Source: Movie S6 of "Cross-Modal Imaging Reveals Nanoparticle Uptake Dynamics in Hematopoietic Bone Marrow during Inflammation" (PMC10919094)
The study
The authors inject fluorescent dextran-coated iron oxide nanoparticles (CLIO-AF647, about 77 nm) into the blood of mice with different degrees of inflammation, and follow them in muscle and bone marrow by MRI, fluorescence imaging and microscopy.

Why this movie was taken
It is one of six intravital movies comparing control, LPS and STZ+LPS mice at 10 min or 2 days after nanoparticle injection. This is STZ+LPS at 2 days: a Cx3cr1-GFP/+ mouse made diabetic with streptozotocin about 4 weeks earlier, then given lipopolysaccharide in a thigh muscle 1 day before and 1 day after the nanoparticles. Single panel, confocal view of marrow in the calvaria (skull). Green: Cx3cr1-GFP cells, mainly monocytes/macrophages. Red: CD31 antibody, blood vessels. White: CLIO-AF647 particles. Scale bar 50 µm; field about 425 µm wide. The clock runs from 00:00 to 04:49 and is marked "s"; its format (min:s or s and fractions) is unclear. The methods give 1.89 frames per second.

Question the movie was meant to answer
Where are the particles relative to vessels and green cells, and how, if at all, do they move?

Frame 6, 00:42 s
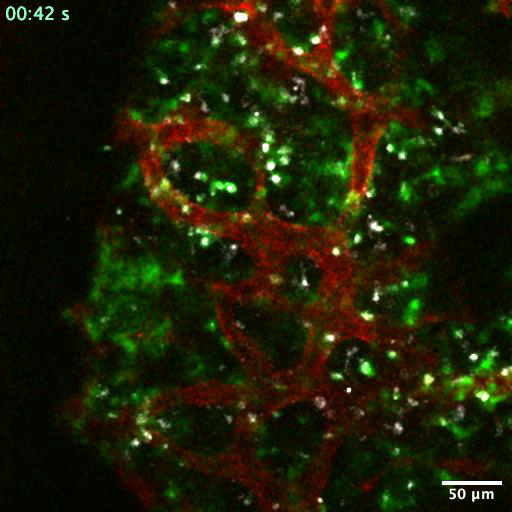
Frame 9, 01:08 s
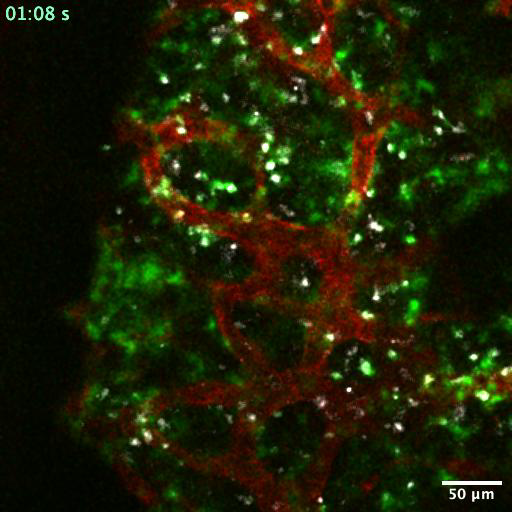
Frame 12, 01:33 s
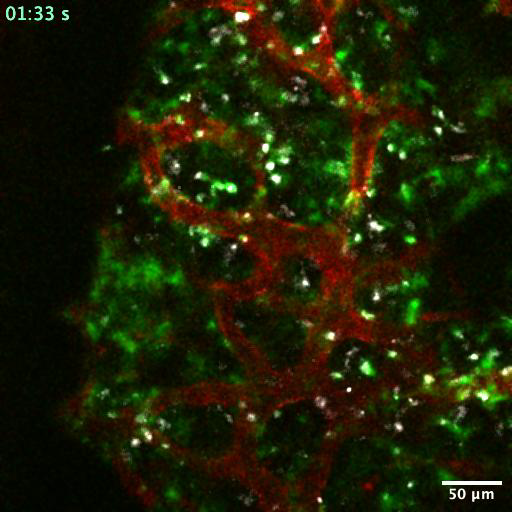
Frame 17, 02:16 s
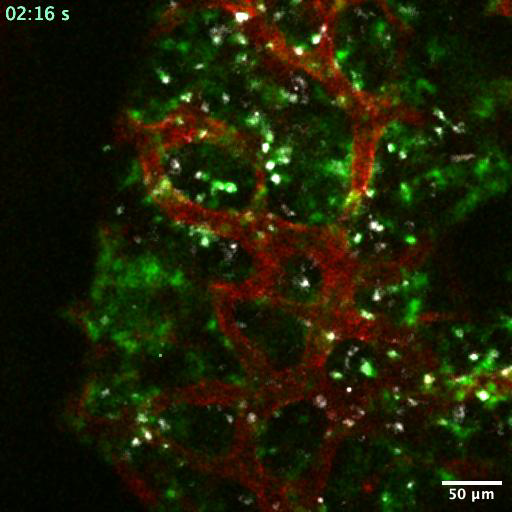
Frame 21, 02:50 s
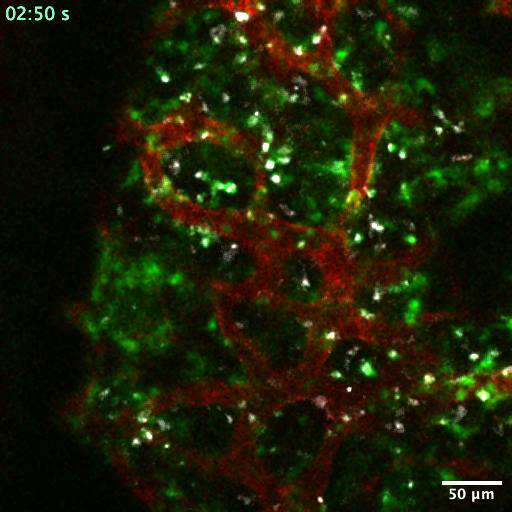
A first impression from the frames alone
Successive carriers reappear at two small waypoints in the junction. Frames: GFP-positive spots, most with CLIO, appear in nearly the same mid-junction zone (about 15 µm across by eye) in frames 5, 7, 18-20, 25 and 29. They also appear in a similar-sized far-edge zone in frames 6, 8, 11, 22 and 26. Few are caught between the two (frame 21 is an exception), and both zones are empty in other frames, so one resident cell does not explain them. The notes treat these as separate passages and do not say the positions recur. Inference: cells may follow one slow streamline, or stop at discrete adhesive patches or slow-flow pockets. Sinusoids are known to capture leukocytes through selectins and VCAM-1, but a fixed chain of stopping sites inside one sinusoid is not expected from the background. The count is small and the zones were chosen by eye.

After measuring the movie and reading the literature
Apparent stopping sites probably reflect slow frame rate
Glowing immune cells seem to reappear at two spots in a wide marrow vessel, but the spots are about one frame's travel apart (8.5 seconds), so slow sampling of moving cells probably explains most of the pattern, although five cells are too few to exclude a real slow spot.

Not tested, and not testable here: adhesion, blood flow, focal depth, and anything shorter than 8.5 s. One test came out against my reading, as given below.

What is seen. Cells carrying nanoparticles cross this wide junction, and five inferred passages are caught mostly in two places, in one movie of one vessel. The image is steady to 0.4 pixel. Two details of the observation change. Frames 18-20 are one cell that had crawled since frame 12 at 0.1-1.0 µm/s. And the stretch between the zones is sparse rather than empty, with 9 detections against 1 in inverted images at the lowest threshold, several of them dim green cells without particles.

Why fixed stopping sites are not supported. Frames are 8.5 s apart. Every far-edge sighting comes one frame after a sighting upstream, 5 of 5, though only 3 of 5 from the reader's own first zone; one comes from just before it and one from the gap. In 4 of 5 passages the cell crosses in one step of 48-62 µm, and the zones are 53 µm apart. A cell caught at the first place will then be caught near the second, with nothing needed to hold it there. Only 1 of 5 cells lingers in the first zone, and 0 of 5 are seen stationary in the second.

What speaks the other way. If five cells arrived with random phase, a stretch as bare as this one (44 µm) would appear somewhere along the path in 5% of simulations, or 2% if cells go slow-fast-slow. A looser version gave 25-70%. The five passages, zones and vessel were all picked after looking, so these figures overstate the evidence, but they do not favour pure chance. One cell (frames 11-12) may stay within about 10 µm of the second zone, although that site flickers in other frames, and dim spots in frames 30-33 may be a cell slowing there. A shared slow point, from flow geometry or adhesion, remains possible.

The source paper's Fig. 8, Fig. S4 and text report slowed, particle-laden monocytes and suggest ICAM-1 or VCAM-1 adhesion, without mapping sites. The nearest opened paper on local adhesive sites is PMC10378177, ICAM-1 hot spots in inflamed gut. The crawler's speed overlaps known patrolling; the crossing cells are much faster. The LPS day-2 movie shows no recurring pair by eye in two vessels.

I judge the finding mainly a sampling effect, about 65% likely, on a small sample. Imaging faster than one frame per second would settle it.

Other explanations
1. A real slow or release point near zone 1, by adhesion or flow geometry: about 15%. For: five passages within 17 µm, one cell nearly still at f19-20, nulls of 2-5%. Against: 4 of 5 passages are not seen twice within zone 1, though 8.5 s frames cannot show shorter pauses. 2. Slowing at both zones from flow geometry, such as the bend at the far wall: about 12%. For: steps of 20 and 11 µm after zone 2 in the 2 of 5 passages that could be followed, and a tentative dim cell at f30-33. Against: f12 lies on a flickering spot, and dim spots are near the detection limit. 3. Two fixed adhesive stopping sites, the reader's title claim: about 4%. Against: no adhesion marker, and no clear consecutive-frame arrest in zone 2 (0 of 5). 4. Focus loss between zones: about 3%. Against: lumen and a bright cell are visible in the gap at f21. Depth was not measured. 5. A resident flickering cell, or drift: about 1%.

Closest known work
PMC10919094 (source, passages opened): same movie and slowing; it does not map sites. PMC10378177 (passages opened): nearest real case of local adhesive sites, ICAM-1 hot spots beside vessel-associated macrophages that recruit neutrophils in inflamed gut of Cx3cr1-EGFP mice. Differs in organ and cell, and ICAM-1 was measured there. PMC5742122 (passages opened): patrolling averages about 12 µm/min in microvessels and 36 in arteries. The f12-20 crawler (0.1-1.0 µm/s, about 6-60 µm/min) overlaps; the crossing step (about 340-440 µm/min) is far faster. PMC9715433 (search abstract only, not opened): transmigration hot spots in lymph-node venules. In eight searches I found no fixed chain of stopping sites in a marrow sinusoid. Left as new: nothing established, only an untested hint of a shared slow point in one vessel.

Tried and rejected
Drift, splicing and bleaching: not responsible. Raw spot counts in a wide box: rejected, because inverted images gave 204 detections against 296; restricting to the lumen path gave a usable control. The claim that no cell stays near zone 2 was weakened after re-checking f12, and its flickering site makes that frame ambiguous. The claim that chance alone easily gives the gap was weakened by the second null (5% and 2%). Adhesion, tracer flow, focal depth and faster frames cannot be tested from this file. Kymographs of the loop and right limb show cells slowing, pausing and leaving at various places, with no recurring pair by eye.

